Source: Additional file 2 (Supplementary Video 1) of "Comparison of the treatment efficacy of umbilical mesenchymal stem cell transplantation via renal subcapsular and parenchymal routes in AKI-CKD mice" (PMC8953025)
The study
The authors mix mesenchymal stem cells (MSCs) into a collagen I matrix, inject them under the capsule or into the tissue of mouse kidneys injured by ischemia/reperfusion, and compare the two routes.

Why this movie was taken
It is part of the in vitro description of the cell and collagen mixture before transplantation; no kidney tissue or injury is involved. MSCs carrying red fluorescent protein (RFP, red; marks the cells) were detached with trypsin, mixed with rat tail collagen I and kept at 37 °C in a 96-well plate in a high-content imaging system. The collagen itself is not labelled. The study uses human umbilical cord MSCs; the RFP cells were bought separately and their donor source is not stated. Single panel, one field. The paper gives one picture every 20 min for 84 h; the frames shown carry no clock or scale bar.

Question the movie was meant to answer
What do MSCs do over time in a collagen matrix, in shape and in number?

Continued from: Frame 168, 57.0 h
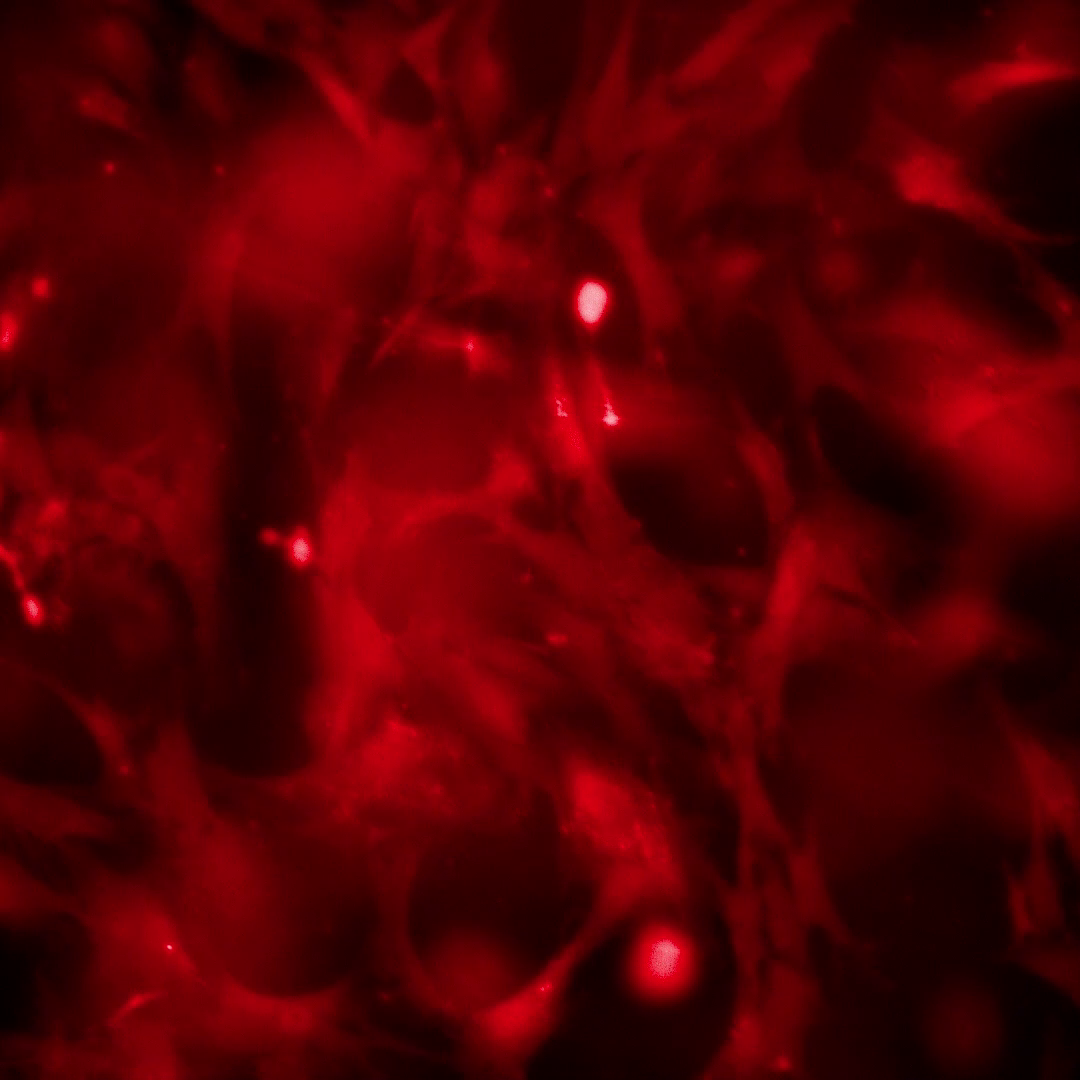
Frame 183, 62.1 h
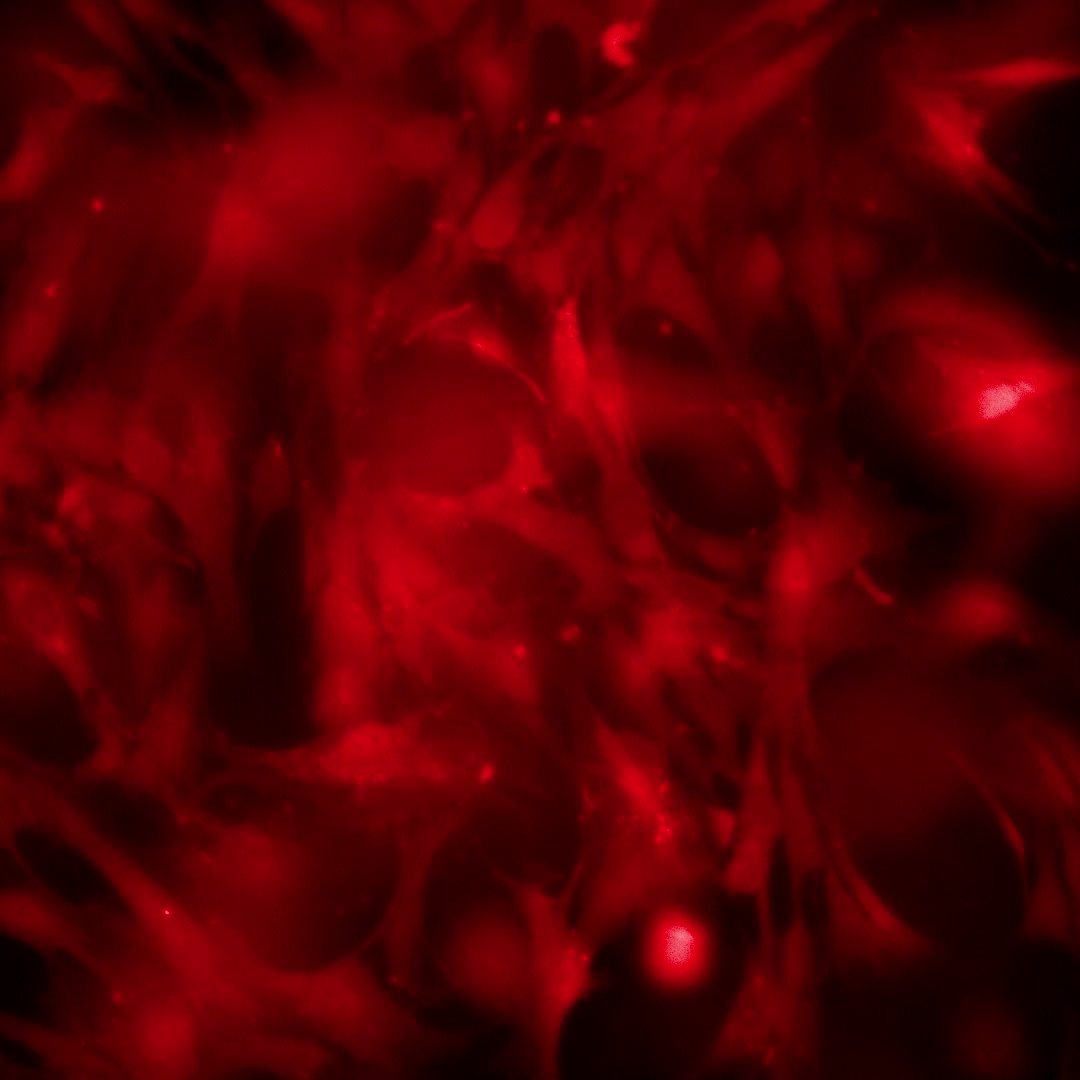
The MSCs that had balled up re-enter the network. The central oval stayed round until 57.4 h while the bead on its fibre swelled. At 57.7 h two bodies were joined by a thick bridge, and by 58.0 h a flat body above was linked by a long neck to a new bright spindle lying parallel to the speckled cell. Two daughters respreading along the mother's fibre explain this, but one cell refilling the process it had left could look the same. On the left, the far-left body spread into a cell with an RFP-poor oval, probably its nucleus, and a small spindle stays on the margin of the dark gap, so those cells lived.

New divisions follow. In the upper centre a compact body at 59.4 h was two at 59.8 h and had blended into the network by 60.1 h. Left of centre a diamond-shaped bright body at 60.1 h broke into lobes at 60.4 h and spread, probably also dividing. A curled, RFP-bright body at the top, compact since 61.8 h, is still unresolved. On the right a blurred, elongated cell brightens around 62 h without rounding, so it is more likely nearing focus.

Cells keep remodelling the network. A speckled cell near the unspread round one narrows as its bridge to the cell below is rearranged, and new strands arch around the lower-right RFP-poor space. The round cell stays unspread.

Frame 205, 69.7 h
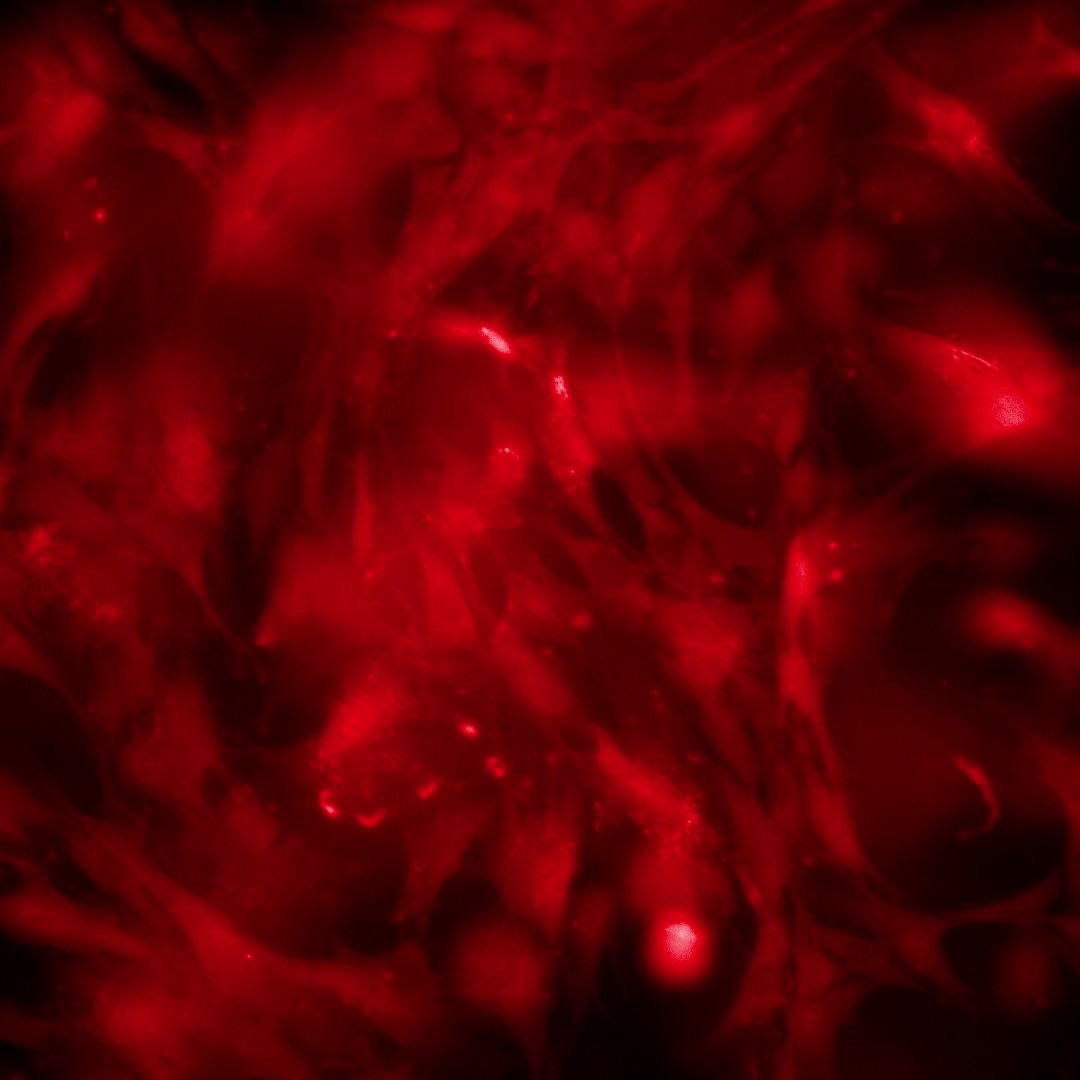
The MSCs are dividing repeatedly, and cleavage products now appear in several places. The curled body at the top became two at 62.8 h. A cell near the unspread round cell split at 62.8 h, one in the upper centre at 63.5 h and one at the right edge at 66.6 h, each from a single round body seen about 20 min earlier. At 68.3 h a close pair among the right-hand spindles came from one oval at 68.0 h. The two compact bodies in the upper centre at that time are two different cells; the right-hand one spread into two pieces by 68.6 h. An oval below the central RFP-poor space, bright only from 67.3 to 67.6 h, remains unresolved.

The division at the right edge also changed the network. A thin strand inside the lower-right arch met that cell until 65.9 h; when the cell rounded at 66.2 h the strand's end came free with a bright tip, and by 69.7 h it had shortened and bent into a hook. Mitotic loss of adhesion probably cost the strand its anchor. The daughters then stretched into a new bridge below it. Elsewhere, cells partly fill the dark gap left of centre.

From about 65 h bright specks and crescents shift around the rim of a cell next to the speckled lower-left one. Their rapid change of place suggests membrane ruffles, though RFP-rich vesicles or fragments are possible. The round cell remains unspread.

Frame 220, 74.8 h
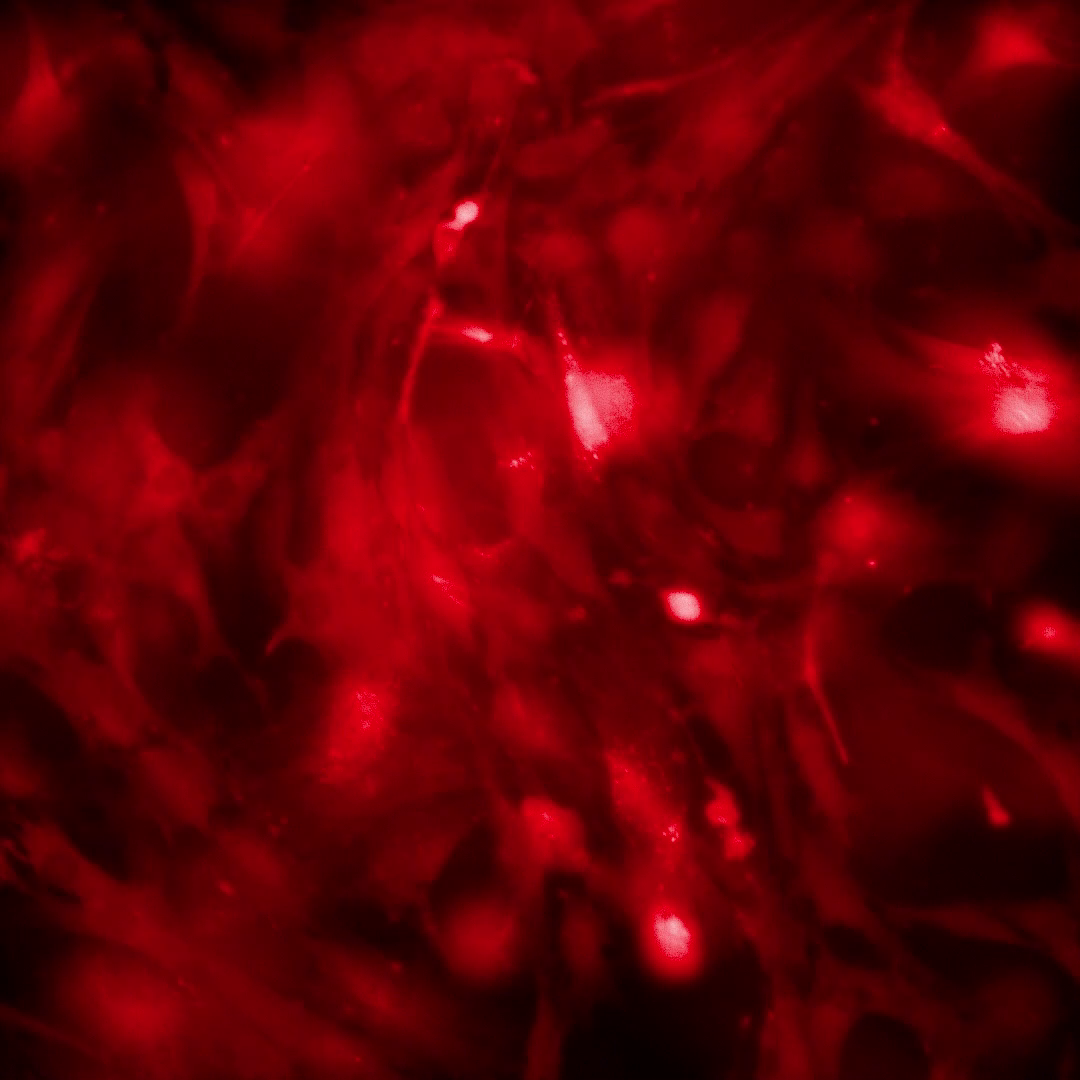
Several MSCs pass through mitosis together. On the left a flat cell became polygonal and RFP-bright at 72.4 h, was more compact and brighter by 73.1 h, was two parts joined by a narrow neck at 73.8 h, and by 74.8 h had faded to two spreading outlines, each with an RFP-poor oval, probably a new nucleus. Beside the dark gap another cell rounded from 71.7 h and was two touching bodies at 72.4 h; one daughter then pushed into the gap as a rounded lobe with its own RFP-poor oval, later drawing out a point. A third split near the top right at 72.0 h. At 74.8 h a lobed pair near the top and another beside the unspread round cell each follow a single round body seen at 74.4 h. A bright oval in the centre, new at 74.8 h, is unresolved.

Next to the central speckled spindle, a large blurred body brightens from 73.1 h. The thin spindle keeps its own outline in front of it, so this is probably a second cell moving in from another depth, not a contraction.

The crescents around the lower-left cell gave way to one smooth arc by 70.3 h and largely vanished by 72.4 h, favouring a moving, ruffling edge over my dead-fragment option. The lower-right hook shrank to a wedge, consistent with retraction. The round cell remains unspread.

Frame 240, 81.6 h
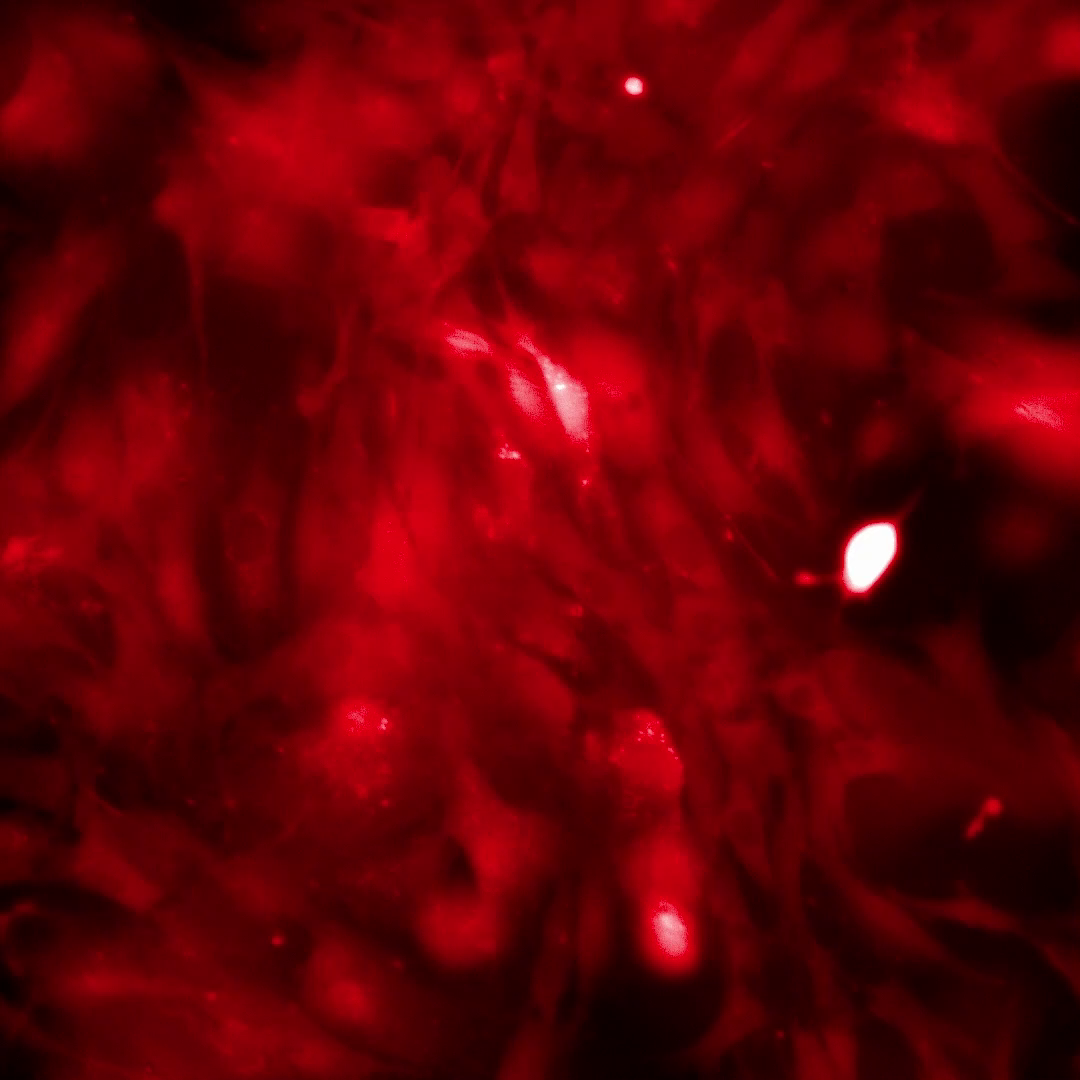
A flat, fan-shaped MSC beside the right-hand dark gap has rounded up within about an hour, probably to enter mitosis. It stayed broad and dim until 80.6 h, after a long process beneath it, probably its own, shortened from 74.8 h and disappeared by 78.2 h. It is now an intensely RFP-bright oval with thin fibres still attached, one with a bright tip, and the area it covered is darker. This fits loss of adhesions with retraction fibres left behind, and cytoplasmic RFP packed into a thicker body.

Other cells completed division. The central oval was two bodies at 75.1 h. At 79.2 h round cells in the upper right and in the lower right each became two, and by 79.6 h both pairs were flattening around RFP-poor ovals, probably nuclei. Spindles split at 80.6 h on the upper right and at 81.3 h on the upper left.

A short, bright body near the top behaved differently: it shrank steadily from 76.8 h into a small sphere by 80.9 h without splitting, so it is probably a dying cell or fragment.

The blurred central body has resolved into a spindle parallel to the speckled one, and cells have largely filled the neighbouring RFP-poor space. The lower-right wedge rounded into a bead with a short tail, suggesting a remnant. The long-lived round cell remains unspread.

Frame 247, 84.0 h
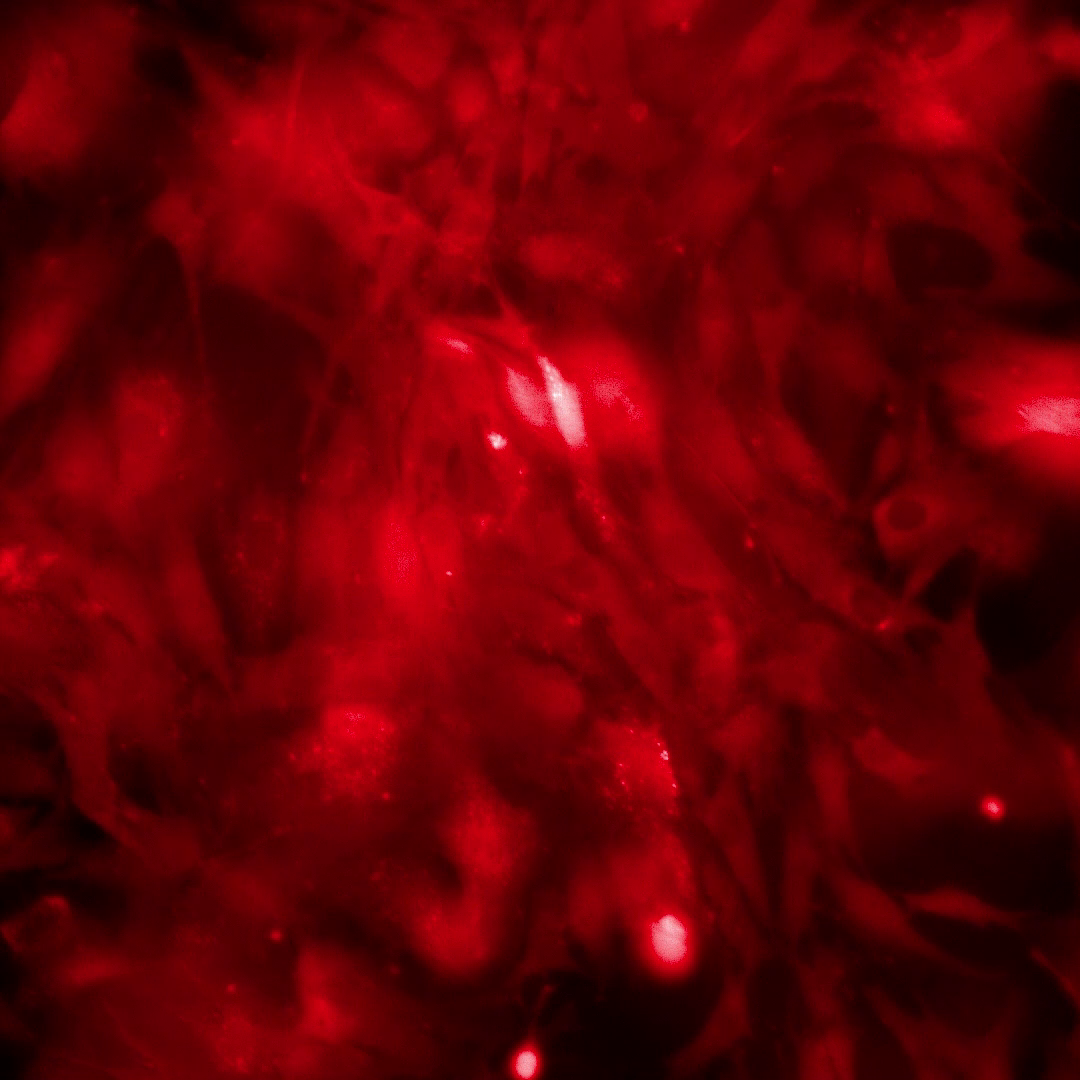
The rounded MSC on the right has divided, one of the clearest mitoses in the movie. By 82.0 h its bright oval had given way to two unequal bodies, the upper one with ragged, probably ruffling edges. By 82.3 h both had flattened, and each showed an oval RFP-poor area, probably a re-formed nucleus that excludes the cytoplasmic reporter. The quick loss of brightness fits each daughter thinning as it regains adhesion, perhaps along retraction fibres. Cleavage itself fell between frames, but two spreading, nucleated cells argue strongly against death or simple contraction. The daughters and a pointed neighbour now narrow the dark gap. Left of centre, another bright spindle at 83.0 h was two cells with RFP-poor ovals at 83.3 h.

At the lower edge, a compact bright oval with thin strands appears only at 84.0 h, too late to tell mitosis from contraction. The lower-right remnant has collapsed into one round speck. The small sphere near the top lost its brightness between 82.6 and 83.0 h and left a faint ring in the same place, so it probably lysed or was degraded. The long-lived round cell is still unspread.

Over 84 h the MSCs elongated, networked and divided often: in about 40 places a compact bright body gave way to two. Denser coverage therefore includes real growth, though inward migration, overlap and death prevent a net count.

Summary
MSCs in collagen grip fibrils, push out actin-based protrusions and pull with actomyosin. This is known from other collagen cultures, since only cytoplasmic RFP is visible here. At 0 h most in-focus cells were already spindle-shaped or stellate, so recovery from trypsin rounding was largely missed. By 10.6 h, short processes had given way to long arms meeting in a loose network. From about 24 to 49 h, cells crawled, and one reversed along its own track, while others arched around RFP-poor spaces, probably under tension. These arches formed, shifted and filled in, so the network kept remodelling. Cells divided throughout, from 2.4 h on: in about 40 places a spread cell contracted into an RFP-bright body, usually for 20–60 min, became two bodies and respread, often along the mother's old axis. From 72 h many daughters showed RFP-poor ovals, probably nuclei. One large cell collapsed within 20 min, blebbed by 5.5 h and lost its swollen sphere in one step at 10.6–10.9 h, probably through rupture and death. By 84 h, overlapping cells covered most of the field.

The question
The movie answers it well for shape and partly for number. MSCs elongate, extend processes and link into a changing network, as the 0, 10.6 and 31.8 h frames show. The initial change from round to spread is not shown for most cells. They also multiply: divisions are clear at 2.4, 8.2, 19.8, 48.5, 73.8 and 82.0 h, among many others, while few deaths are seen. The field's mean RFP signal about doubles over 84 h, in line with growth, but reporter level, inward migration, gel compaction and out-of-focus overlap also affect it. Proliferation is therefore shown, but its net rate cannot be measured.

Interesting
First, one cell crawled down a thin central strand by 31.8 h, turned, and climbed back up it by 41.7 h. I am fairly sure it is the same bright, speckled cell. Aligned collagen may guide it either way, with the cell switching front and rear. Fibre imaging by reflectance or second-harmonic microscopy, with myosin inhibition, could test this.

Second, division disturbs the network. At 66.2 h a strand lost its hold as the cell it touched rounded to divide, then recoiled into a hook. The timing is clear, the cause probable. Adhesion and nuclear reporters would show whether mitotic loss of adhesion releases such links.

Third, one bright cell stayed unspread for 84 h while neighbours spread. It became two-lobed for about 5 h near 26 h without separating, and looks blurred from about 31 h, probably by leaving focus. Retained RFP argues against early lysis, but it may be dormant, adhesion-defective or dying. Persistence is near certain, viability unknown. A membrane-impermeant DNA dye, caspase reporter and integrin staining could distinguish these.

